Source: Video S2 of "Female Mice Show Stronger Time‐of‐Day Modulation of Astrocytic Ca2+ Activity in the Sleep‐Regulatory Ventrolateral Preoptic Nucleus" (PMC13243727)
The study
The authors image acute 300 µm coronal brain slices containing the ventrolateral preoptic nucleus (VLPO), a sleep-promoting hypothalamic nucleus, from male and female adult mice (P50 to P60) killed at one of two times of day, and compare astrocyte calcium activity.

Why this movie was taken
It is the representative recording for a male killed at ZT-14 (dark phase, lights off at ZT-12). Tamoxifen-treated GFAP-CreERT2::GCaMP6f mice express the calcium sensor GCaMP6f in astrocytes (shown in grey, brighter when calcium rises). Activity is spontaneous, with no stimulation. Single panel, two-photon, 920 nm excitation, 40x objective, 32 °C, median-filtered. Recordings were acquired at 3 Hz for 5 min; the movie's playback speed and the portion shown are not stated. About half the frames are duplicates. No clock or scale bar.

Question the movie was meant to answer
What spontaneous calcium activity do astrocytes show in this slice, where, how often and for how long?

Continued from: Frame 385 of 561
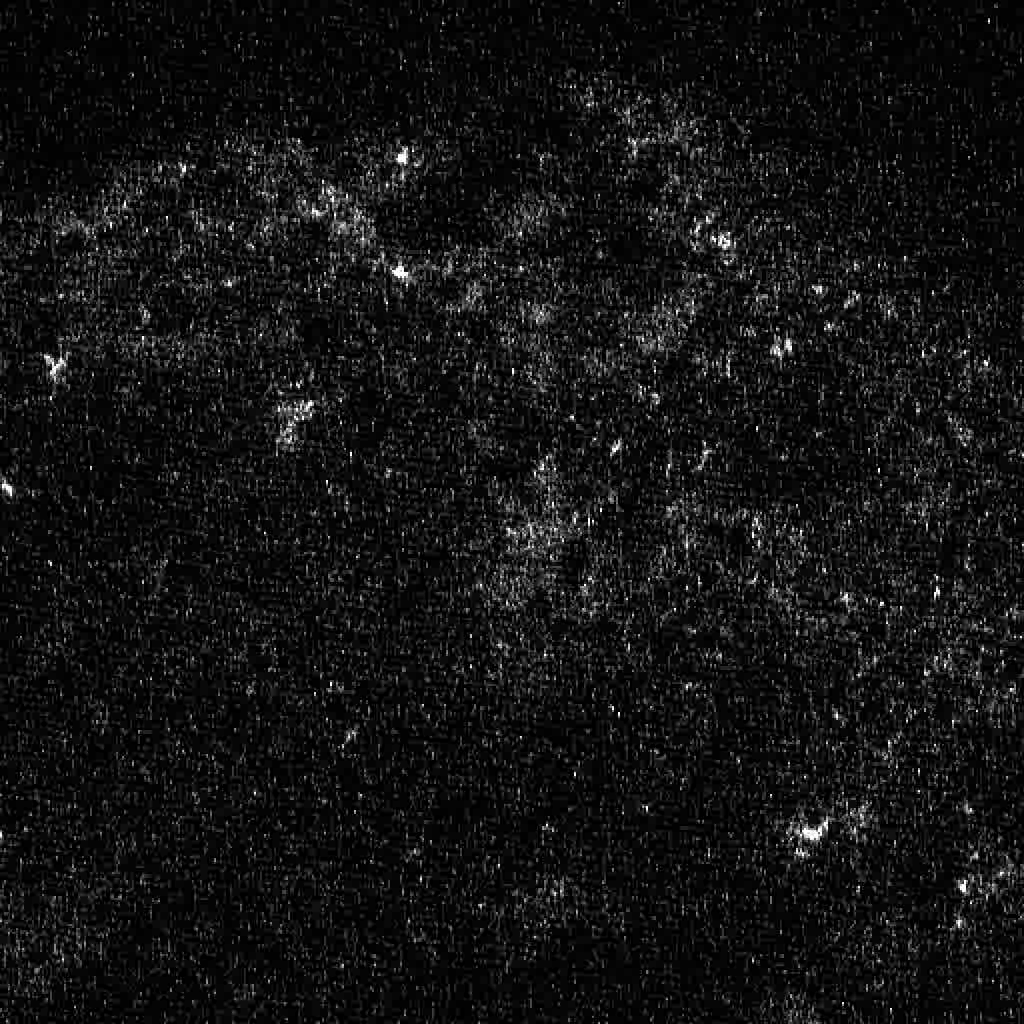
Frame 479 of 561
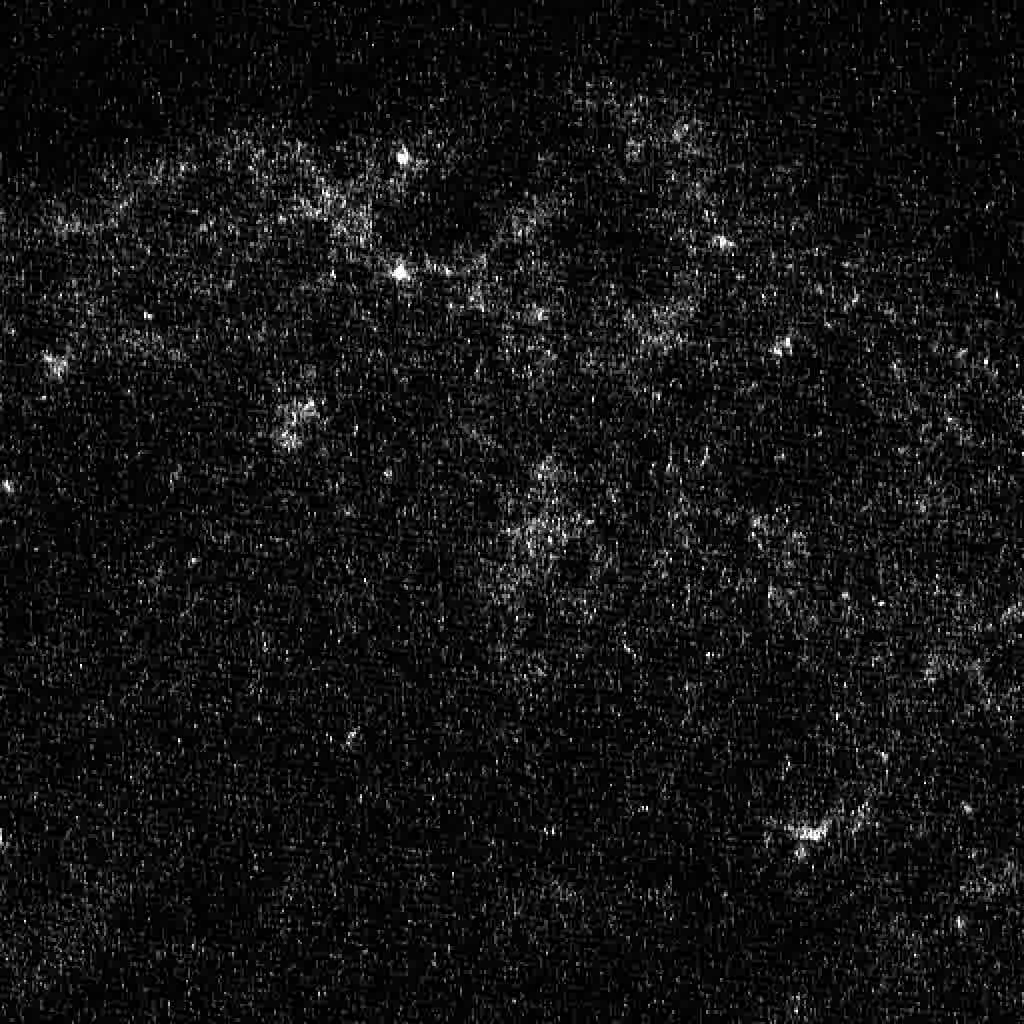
One astrocyte compartment near the right side of the tissue produced the strongest calcium rise relative to its baseline seen so far. It fired repeatedly, with small peaks near frames 402 and 430, a larger one near frame 452 and the largest near frame 467, about five times its resting signal. That last peak lasted about 9 frames at half height, 3 to 5 s, and has nearly gone by this frame. Growing peaks at one site could mean that calcium stayed raised between releases and made the next larger, or that the drive to the cell was increasing; the recording cannot choose. A second compartment, farther toward the right edge, rose between about frames 459 and 477. The two nearly coincide, but no brightening links them, so chance is enough.

Elsewhere, a compartment near the upper left rose around frames 400 to 430 and a small one beside the lower-right streak around frame 407. These are local events as well.

The cluster left of the central patch stays on its plateau, so sustained elevation and branches in focus remain the alternatives. A small site near the lower-right edge has lost about half its signal without a preceding rise, which may be calcium settling to a lower level or loss of focus. The streak's curved branch has become visible gradually, unlike a travelling calcium signal.

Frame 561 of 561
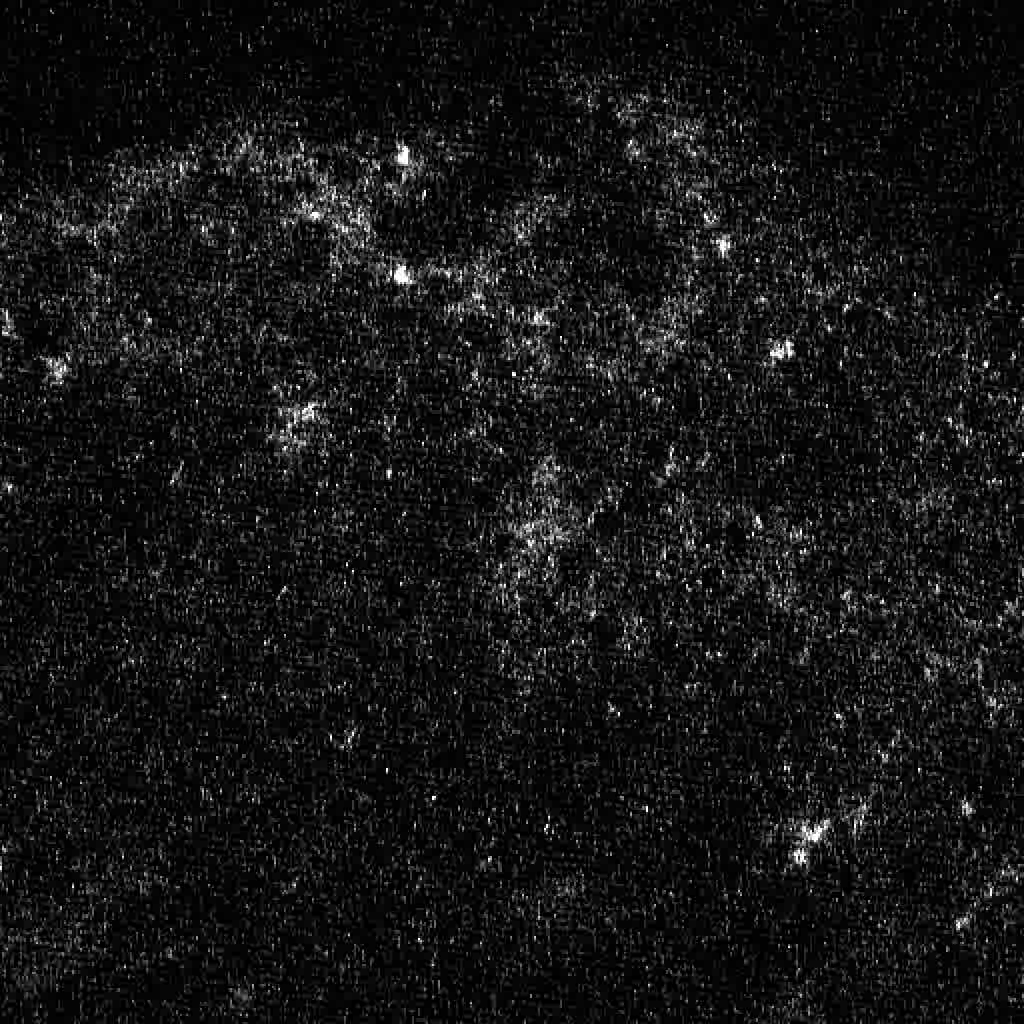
VLPO astrocytes remain active to the end of the recording. On the left, below the cluster, a branched group of processes brightened from about frame 479, reached more than twice its resting level near frame 499 and fell back, tracing a short fork that looks like part of one arbor. In the right-hand part of the tissue, a compartment close to the one that rose near frame 285 peaked around frame 509 at nearly three times its baseline and lasted about 10 frames at half height, 3 to 5 s. Just above the central patch, one small compartment rose twice, near frames 534 and 554, for 6 to 7 frames each. Repeated rises at or near the same places suggest favoured sites of calcium entry or release.

The cluster left of the central patch holds its plateau. It has stayed high far longer than any of these transients, so it is best treated separately, as sustained elevation or branches that came into focus. The second bright point beside the lower-right streak has also built up gradually over a large part of the recording, which fits slow drift or a slow calcium change better than a spreading event.

The activity is therefore a scatter of brief local rises on top of slow brightness changes. No wave crosses from one territory to another.

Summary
VLPO astrocytes in this slice produce many brief, local calcium rises throughout the recording. Each is confined to a small patch of processes and fades without a cell-to-cell wave. The strongest peak near frames 87, 206, 303, 467 and 509, reaching about three to five times resting signal in their brightest parts. Some compartments fire more than once. In other preparations, store release, influx through membrane channels and mitochondrial efflux can start such events [PMC8533159]; this movie cannot separate them.

Slower changes lie underneath. The left-edge site, the spot on the dark gap's upper margin and the cluster left of the central patch brighten over tens to hundreds of frames. Tissue creeps during the recording, so these sites may be coming into focus. The cluster climbs from roughly frame 220, fastest between about 300 and 370, then stays high. The lower border of the gap is an exception: it brightens within about 10 to 15 frames near frame 75, too fast for the measured drift, and stays raised.

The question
Largely answered for this slice. Where: through the labelled tissue, mostly in patches smaller than the round, cell-sized holes, occasionally larger. How often: 54 clear events in 561 frames by one conservative threshold, which found almost none when the signal was inverted; the count depends on that threshold. They are spread over the whole recording without obvious synchrony. How long: typically about 13 frames at half height, with most between 8 and 24. Consecutive frames all differ, so 13 frames is about 4 s if they run at 3 Hz, or 7 s if the movie spans 5 min; the field total is about 17 or 11 events per minute respectively. The largest event in area, near frame 206, stays above half height for about 30 frames (10 or 17 s). These are display intensities without background correction, so amplitudes are approximate. A companion recording from a male at ZT-2 contains at least one event covering several times the area of any here, but single slices cannot establish a time-of-day or sex difference.

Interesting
First, one right-side compartment fires with growing peaks, near frames 402, 430, 452 and 467. Residual calcium could sensitise IP3 receptors to the next release, or synaptic drive could be rising. Confidence is high in the sequence, low in the cause. Blocking store refilling, and separately blocking neuronal firing, would distinguish them.

Second, the event near frame 206 starts as a small focus and expands within about 10 frames, yet the adjacent cluster does not follow. It may be a functionally separate branch domain or a neighbouring cell. Confidence is moderate in the expansion, low in the boundary. Filling that cell with dye would show whether the two belong together. The faint band that returns near its position late in the movie brightens slowly, so it is not clearly a repeat.

Third, the cluster's lasting rise could be a change in resting calcium. In hippocampal slices and cortex, resting calcium predicts the amplitude and peak of astrocyte events [PMC7068654]. Confidence is low, because the tissue deforms unevenly: the left-edge site moves upward and inward by about 12 pixels, under half the width of a cell-sized hole, while the lower-right streak barely shifts. A calcium-insensitive red protein with rapid z-stacks would separate calcium from focus.

